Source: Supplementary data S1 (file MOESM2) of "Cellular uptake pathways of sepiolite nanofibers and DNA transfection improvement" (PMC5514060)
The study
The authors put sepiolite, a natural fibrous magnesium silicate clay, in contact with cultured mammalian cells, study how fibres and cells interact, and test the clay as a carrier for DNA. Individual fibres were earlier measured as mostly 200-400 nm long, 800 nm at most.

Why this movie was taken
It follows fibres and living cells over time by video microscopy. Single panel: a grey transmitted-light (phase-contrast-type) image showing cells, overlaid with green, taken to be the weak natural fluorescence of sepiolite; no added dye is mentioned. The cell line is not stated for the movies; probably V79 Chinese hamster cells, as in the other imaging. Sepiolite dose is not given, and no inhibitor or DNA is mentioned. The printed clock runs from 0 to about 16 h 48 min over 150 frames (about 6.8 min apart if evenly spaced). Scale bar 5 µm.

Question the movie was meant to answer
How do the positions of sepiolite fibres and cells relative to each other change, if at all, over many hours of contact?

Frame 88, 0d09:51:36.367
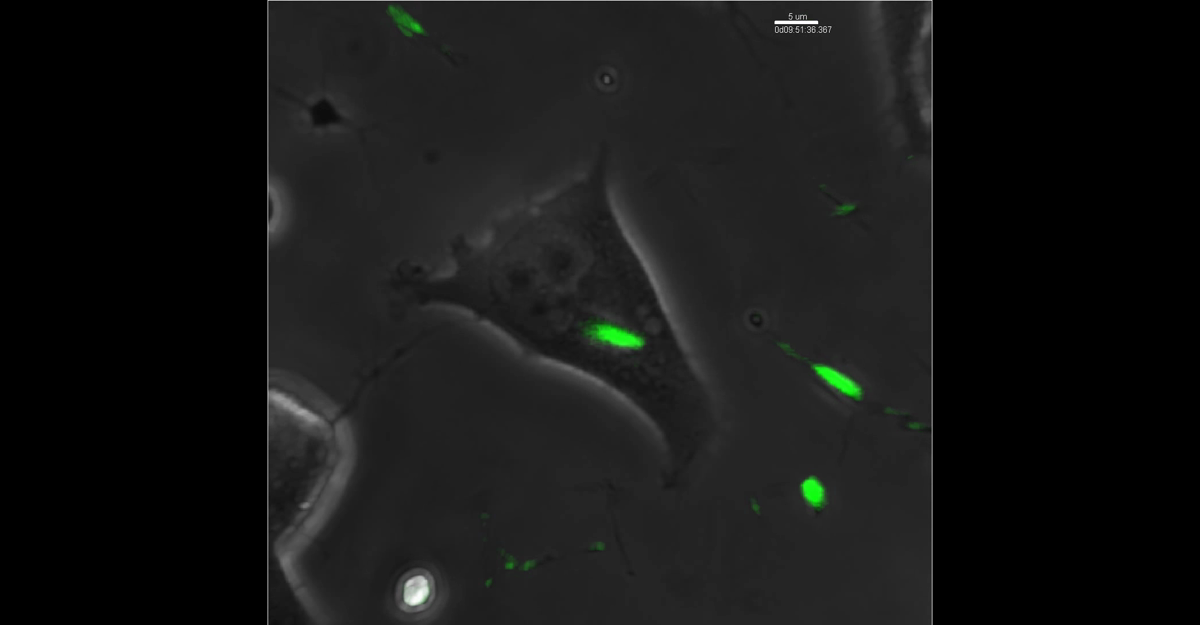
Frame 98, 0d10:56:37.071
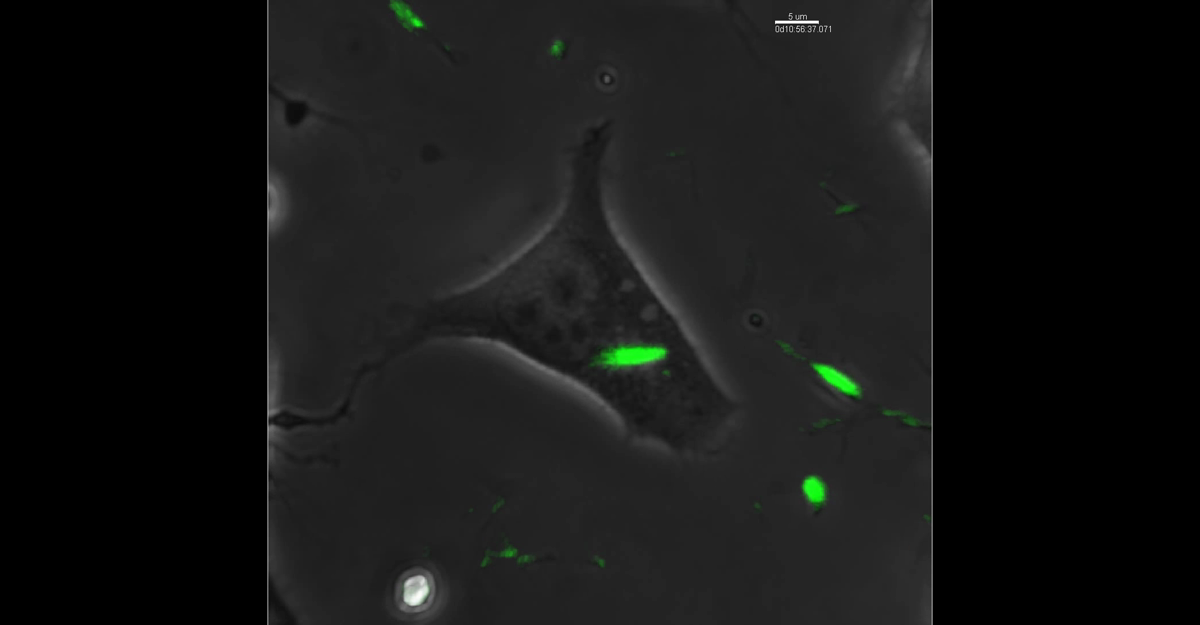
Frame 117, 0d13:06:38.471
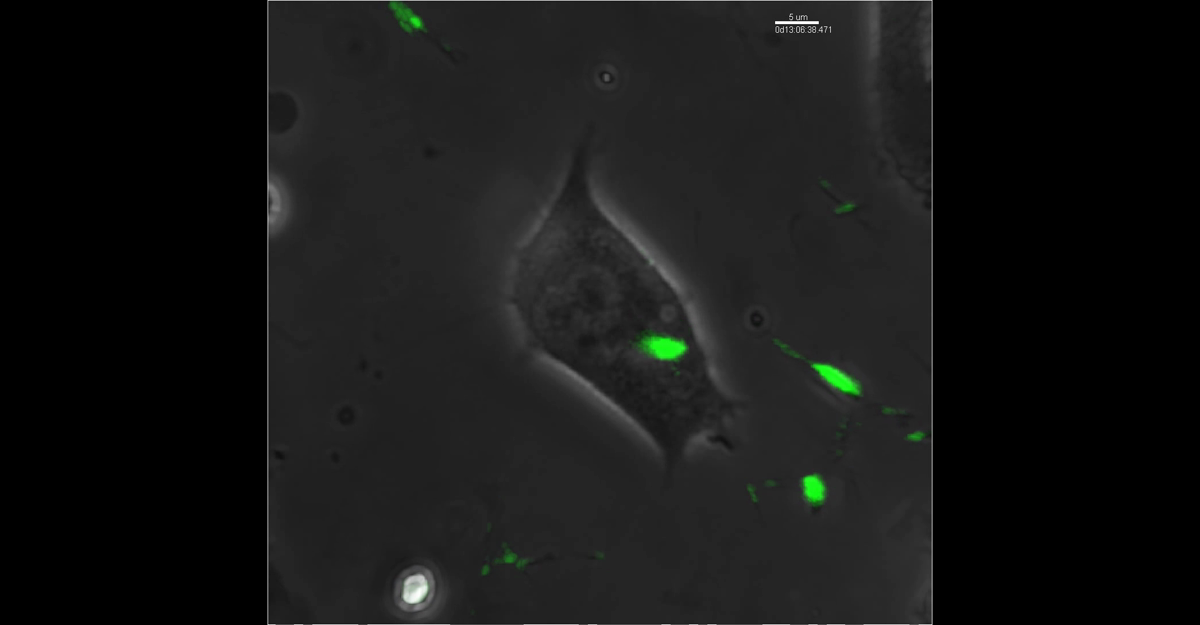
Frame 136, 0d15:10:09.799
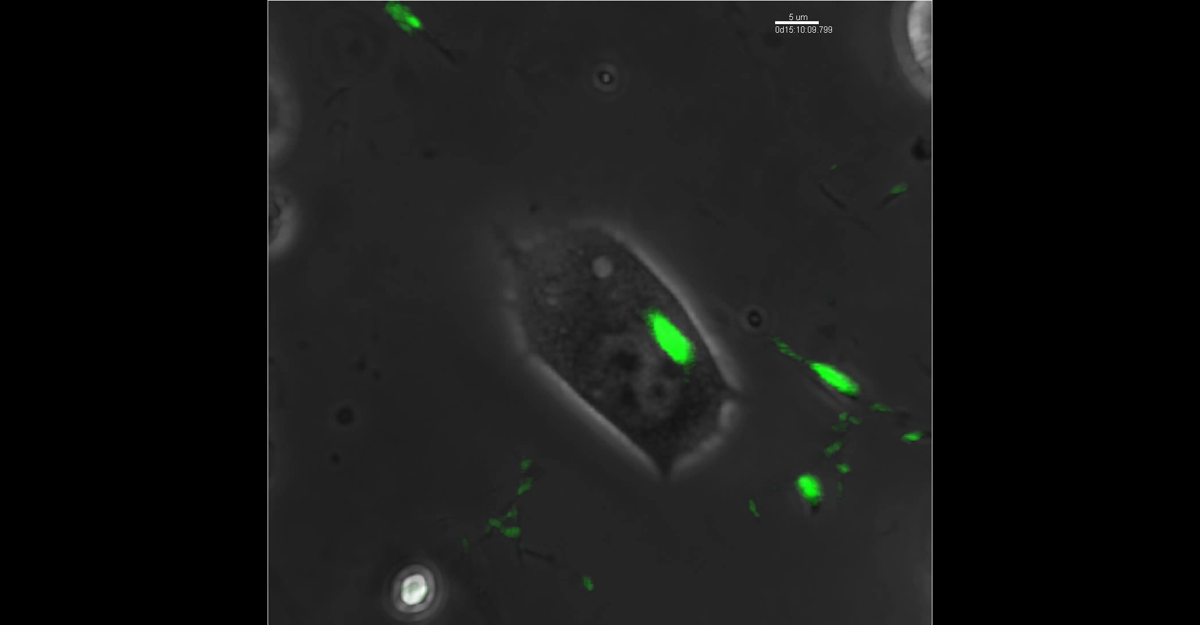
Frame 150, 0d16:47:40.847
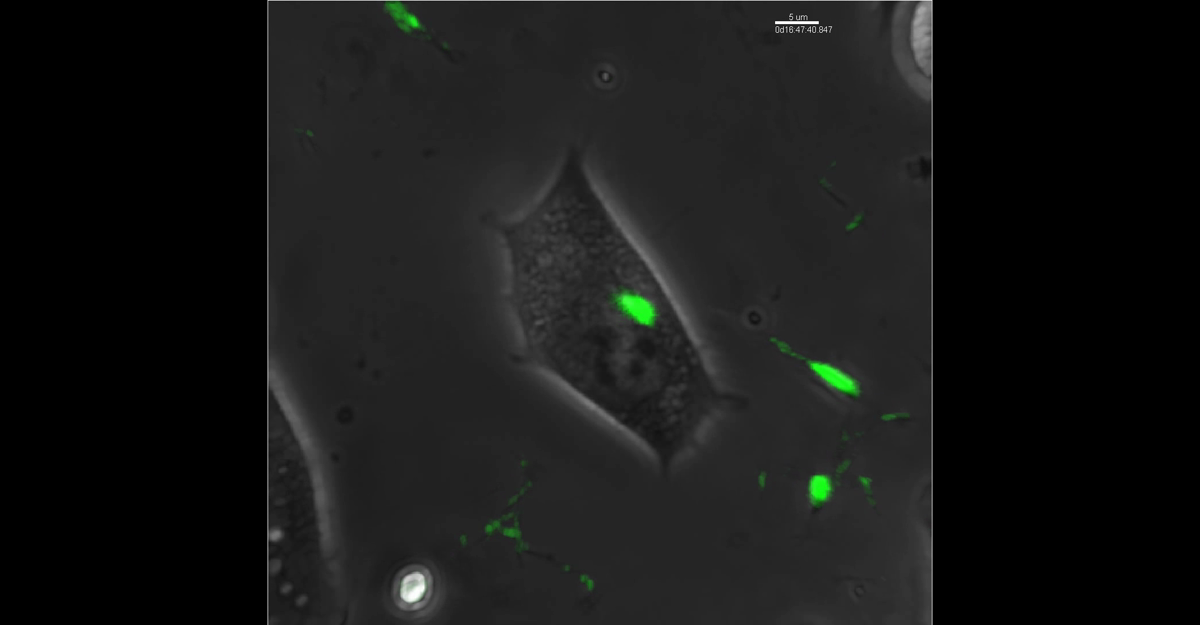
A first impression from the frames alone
Nucleus and clay exchange places, as if cytoplasm flowed around a moving nucleus. Frames: as the front is withdrawn, the nucleus moves rearward past the bundle, while bundle and pale vesicle move toward the old front; the bundle also turns strongly. Inference: volume displaced by the nucleus flows back along its side and carries both objects. This counterflow is simpler than separate cortical holding of the clay, and would favour clay lying in the cytoplasm. Established: a closed cell must return volume displaced by its nucleus. Bundle turning is what shear past the nucleus would give. Carriage by the dorsal cortex remains possible.

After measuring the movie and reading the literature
Cell nucleus and clay bundle swap places once
In one cell out of the few that could be followed, the nucleus and a clay bundle really do swap ends over about an hour and a half, but they do not move like objects in a flow going around the nucleus: first the nucleus slides past a nearly still bundle, then bundle, vesicle and nucleus all jump the same way.

The deciding test, following fine granules or a cytosolic tracer along both sides of the nucleus, could not be run: patch matching works on a synthetic shift but only about half of the real points beat a time-shifted null at 6.5 min per frame. What follows is one event in one cell, from tracks of three objects.

The exchange is seen. At frame 127 the bundle lies to the right of and slightly below the nucleus; by 140 it lies above it, and stays there. Fixed debris moves by at most 2 pixels.

It has two phases. From 127 to 136, along the cell's long axis, the nucleus moves 5.5 um to the lower right and a large pale vesicle 11 um the other way. The bundle's centre shifts 2.6 um and its lower end 1.7 um; part of this is its image lengthening from 46 to 78 pixels, as a tilted rod would on lying flat or coming into focus. From 136 to 140 the bundle moves a further 6.9 um toward the top, where the cell edge re-extends, and the nucleus moves 3.9 um the same way.

This fits poorly with cytoplasm flowing back around the nucleus and carrying both objects. The bundle stands still while the nucleus advances (132-136); its largest step is with the nucleus; nuclear and bundle steps oppose in only 5 of 10 frames and correlate positively if at all (r=0.54); and its strong in-plane turn, 83 to 40 degrees, came in frames 122-125, before the window, when nucleus and bundle moved together.

Some measurements favour the reader or count against my reading. Bundle and vesicle steps correlate (r=0.66, p=0.03, weighted by one common jump), so something shared may carry both. A second small vesicle enters the area the nucleus left. Opposed arrows appear beside the nucleus in frames 127-129. Slow return flow is not excluded.

The best reading, about even odds, is nuclear repositioning past a nearly still bundle, followed by a common shift as the cell re-extends its top. The cause is untested, the front is uncertain, and nothing tells whether the clay is in or on the cell.

The exchange did not repeat in the one clear nucleus-bundle pair of MOESM3 or of MOESM4 (0 of 2); another MOESM4 cell is ambiguous and MOESM5 was seen only coarsely. The paper does not describe it in the passages, supplement and Figures 1, 4, 7 looked at; Figures 2, 3, 5, 6 were not opened. Nuclear repositioning in fibroblasts is known (PMC8043254). What is left is an anecdote.

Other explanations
1. Return flow around the nucleus carries bundle and vesicle (first reader). For: vesicle opposite to nucleus in 127-136; bundle-vesicle step correlation r=0.66; second vesicle filling the vacated area. Against: step directions of nucleus and bundle do not oppose (5 of 10); nucleus-vesicle r=0.33, p=0.32; bundle still while nucleus advances in 132-136; the biggest bundle and vesicle step is with the nucleus; the turn comes earlier; in 127-136 the vesicle moves about 4 times as far as the bundle. Not excluded. About 20%.
2. Bundle outside, on the dorsal surface or cortex, with the nucleus sliding below. For: little bundle travel in 127-136, movement with the cell shape at 137-140. Against: nothing decisive; depth unresolved. About 20%; the kinematics do not separate it from clay inside the cell.
3. Focus or projection alone. Explains part of the bundle's lengthening and the blurred nucleoli in 117-130, but not shifts of 5-11 um against a fixed background. About 10%.
That the motion favours clay in the cytoplasm does not follow from any of these.

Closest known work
Nearest opened: PMC8043254 (passages): in migrating fibroblasts retrograde actin flow and dorsal cables move the nucleus away from the leading edge. Same: nucleus repositioned within the cell; differs: labelled, wound-edge cells, no clay or passing cargo.
PMC8730821 (opened, passages): moving cell boundaries move and shape the nucleus through a viscous cytoskeletal network. Same: nucleus follows edge changes; differs: no cargo counterflow.
PMC6549298 (opened, passages): live imaging of asbestos in macrophages; nothing in the passages on a nucleus passing fibres.
PMC7759381 (abstract only, a check, not opened): organelles and networks co-move in frog egg extract.
PMC5514060: the source (opened).
Left as new: one anecdotal example of a nucleus and a clay bundle changing sides. No new mechanism. Search covered titles and abstracts only.

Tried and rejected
Flow map by patch matching: recovers a synthetic shift at 31 of 31 points, but in real frame pairs only about 40-70% of points beat the time-shifted null; the field over the nucleus is often down-right in 126-133 but reverses at 131-132 and jumps sideways at 135-137. It cannot settle the flow. Threshold outline failed; watershed outline cuts off the top spike, so no area or volume is quoted. An earlier nuclear template gave implausible rotations in blurred frames; no rotation claimed. One run ran out of memory. My first draft said the clay 'barely travels'; that holds for 127-136 only and is corrected here.

